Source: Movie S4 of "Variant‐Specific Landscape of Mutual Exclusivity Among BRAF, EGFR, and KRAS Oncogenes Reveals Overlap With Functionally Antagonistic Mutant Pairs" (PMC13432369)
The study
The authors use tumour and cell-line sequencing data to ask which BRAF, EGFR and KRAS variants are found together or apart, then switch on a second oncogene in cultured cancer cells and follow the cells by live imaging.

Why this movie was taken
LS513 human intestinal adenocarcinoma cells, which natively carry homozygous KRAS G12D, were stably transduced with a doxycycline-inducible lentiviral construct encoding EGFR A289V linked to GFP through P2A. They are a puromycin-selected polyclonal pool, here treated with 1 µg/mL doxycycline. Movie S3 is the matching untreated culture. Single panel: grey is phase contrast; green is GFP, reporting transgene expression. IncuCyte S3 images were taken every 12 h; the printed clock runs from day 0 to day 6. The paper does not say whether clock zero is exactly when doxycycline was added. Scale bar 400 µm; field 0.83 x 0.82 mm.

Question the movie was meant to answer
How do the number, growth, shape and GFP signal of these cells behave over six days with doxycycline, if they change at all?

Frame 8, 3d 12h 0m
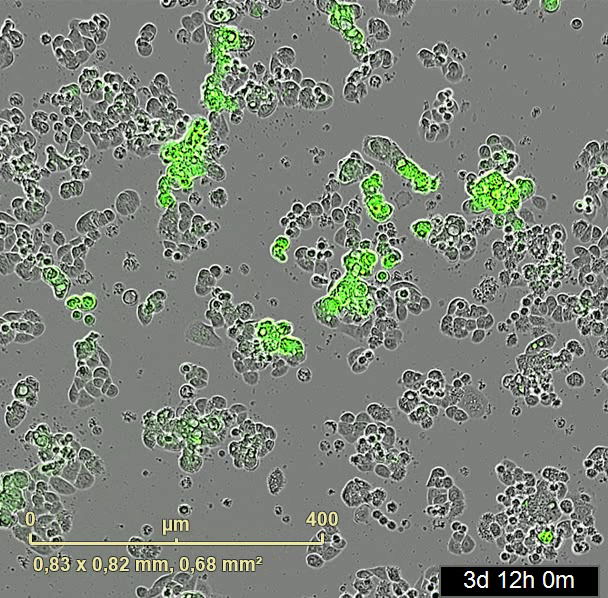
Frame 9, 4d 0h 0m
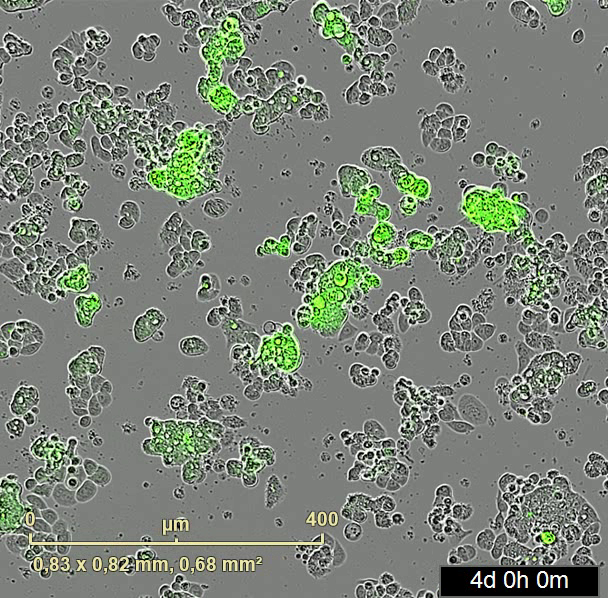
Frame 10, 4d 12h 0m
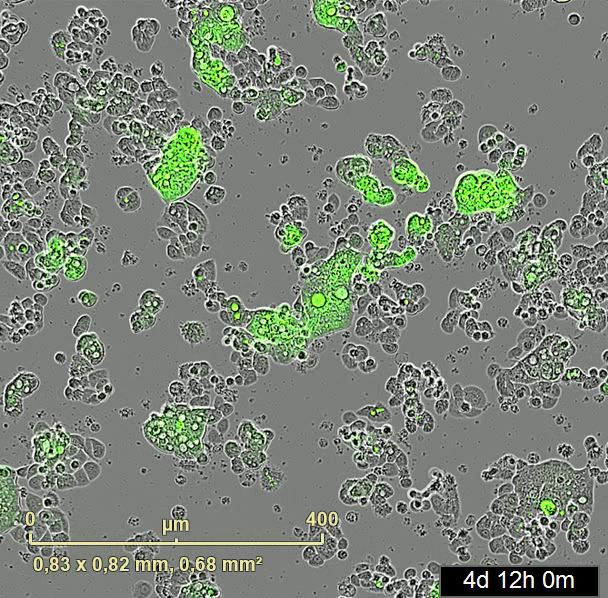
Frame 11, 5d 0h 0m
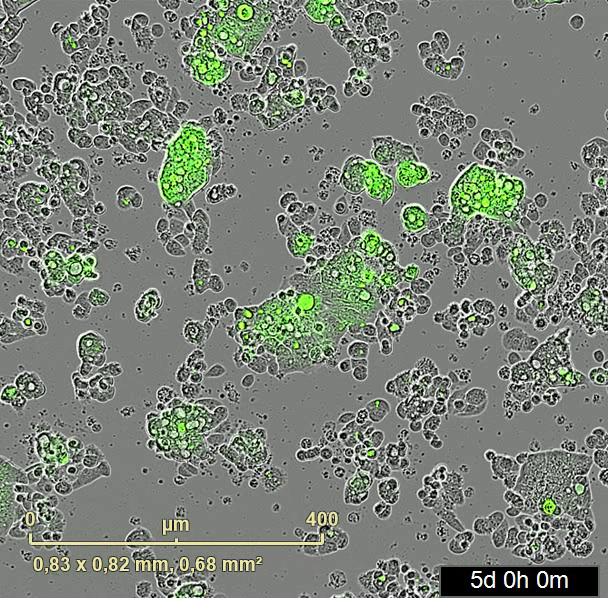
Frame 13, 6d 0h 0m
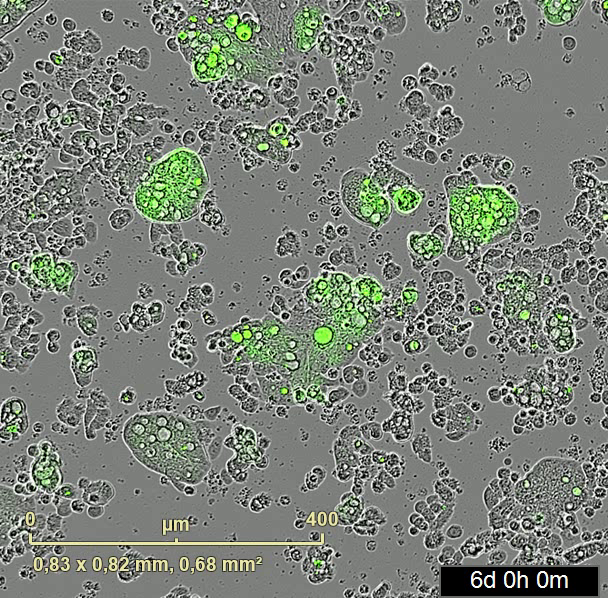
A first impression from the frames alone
Clear round bodies accumulate inside smooth colonies as the culture ages. Seen: round bodies of several sizes, some clear and some GFP-filled, become more numerous from 4d to 6d in most smooth colonies. Established: adding mutant EGFR to KRAS-mutant lung cancer cells causes macropinocytic vacuolation and loss of viability (PMC4478584). Inference: the same overdrive may act here. However, the bodies are large in the weakly GFP-positive lower-left colony and also appear in untreated cells, so lumens, engulfed cells or crowding stress compete. The colonies also stay cohesive to 6d, unlike a purely lethal vacuolation.

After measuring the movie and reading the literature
Round bodies build up in smooth cell colonies
In one movie of KRAS-mutant gut cancer cells switched on to make mutant EGFR, smooth colonies gain round clear or green bodies from day 4 to day 6, but untreated cells form similar bodies by days 3 to 4.5 and dim colonies hold as many as bright ones, so a link to the oncogene is not shown.

The tests that would tie these bodies to EGFR A289V are either missing or came out against it. There is no GFP-only movie, no uptake or marker data, and one field per condition. Among smooth colonies at 6d, two dim ones hold 10 bodies and two bright ones 9, at the same density (6.3 and 6.1 per 10^4 um2). Treated and untreated smooth colonies of the same age (4d) differ by 3.3 to 1.7, p=0.12. The whole-field count at 4d is higher untreated, 33 against 23.

What is seen is solid. In the one treated LS513 movie, round dark-rimmed bodies, some pale and some GFP-filled, appear in all four named colonies. The automatic count rises from 23 at 4d to 69 at 5d12h and 63 at 6d, and larger bodies from 2 to 25. The rise is strongest in the dome and central sheet and weak in the top-left oval. Ideal pasted bodies were all recovered, though real irregular ones are missed.

The untreated culture makes similar structures by days 3 to 4.5: 7 of 9 outlined smooth colonies at 4d hold at least one body. I therefore read the bodies as an intrinsic habit of LS513 colonies, probably vacuoles or lumens growing with colony age. A transgene contribution remains possible. Treated colonies at 6d are denser in bodies than untreated ones at 4d (6.6 against 1.7), but the ages differ and the untreated colonies are later buried. The dim lower-left colony was greener at 4d, so its past expression may have been higher. I first gave weight to a higher body density in GFP-high areas; it may simply reflect that most smooth colonies are green.

Fifteen of 63 bodies at 6d are brighter in GFP than their surroundings. A fluid vacuole should not be, so engulfed or dying cells may account for some. At 12 h intervals no entry event can be seen.

The paper reports shrinkage, detachment and Annexin V positivity, with nothing found on these bodies in the text searches, Figure 5 or Figures S3 and S4. The nearest opened precedent, PMC4478584, shows vacuoles with macropinocytosis when EGFR and KRAS mutants are combined in lung lines. What remains new is a description in one colon line, with cause open. A deciding experiment needs density-matched GFP-only, expression-matched wild-type EGFR and A289V wells, imaged every few minutes with dextran, apical and membrane markers, and EGFR or MEK inhibition.

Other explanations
1. EGFR/KRAS overdrive causing macropinocytosis or methuosis (about 15% as main cause). For: precedent in lung cells; area-wise GFP association; higher density at 6d. Against: untreated colonies have bodies; no GFP dependence among 4 colonies; same-age difference not significant; 15 of 63 bodies are GFP-filled, not expected of a fluid vacuole; no uptake data.
2. Engulfed or dying cells in vacuoles (about 15% as main cause; plausible for some GFP-filled bodies). For: 15 of 63 filled; some with internal structure. Against: most are pale and structureless; no entry event can be resolved at 12 h.
3. Crowding or late-culture stress (about 7%). For: increase with time, present untreated. Against: few bodies in equally old GFP-low areas outside smooth colonies; S4 is the less dense culture.
4. Optical or overlay artefact (under 3%): dark-rimmed bodies are visible in untreated phase images too.
Side reading, not counted or tested: smooth colonies are fused cells (GFP spreads and dims in the central sheet).

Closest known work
PMC4478584 (opened, passages) is nearest: EGFR L858R in KRAS-mutant H358, or KRAS G12V in EGFR-mutant PC9, gives large phase-translucent vacuoles growing with time, single-membrane by EM, with raised dextran uptake and lost viability. Same: second oncogene of the EGFR/KRAS pair and phase-clear round bodies over days. Differs: lung cells with uptake and EM evidence; here colon, cohesive colonies, GFP-filled bodies, and the same bodies in untreated cells. What is left as new is descriptive only: round bodies in smooth LS513 colonies.
PMC6985072 (opened): EGFR/RAS co-signalling; no match for vacuoles, macropinocytosis or LS513.
Not opened, search listings only: PMC6298772 (ERK hyperactivation toxic in lung lines), PMC10907354 (entosis review), PMC13547361 (vacuolar apical compartments in lumen formation).

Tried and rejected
Area-wise GFP association as evidence of oncogene dose: rejected after the colony-level test found none (10 bodies in 2 dim against 9 in 2 bright colonies). Same-age treated against untreated smooth colonies: 3.3 against 1.7, p=0.12, not significant. Treated 6d against untreated 4d (p=0.0002): age-confounded, not used as proof. Comparison at matched cell cover (treated late 15-69 against untreated 2-3d 15-23): age-confounded too. Fall of the S3 count to 7 at 6d: pasted ideal bodies are all recovered there (40 of 40), so detector failure alone does not explain it, but covered colonies would hide real bodies. First matched-filter detector: low recall. Published GFP-only and EGFR-WT panels as controls: too coarse, and WT not expression-matched.

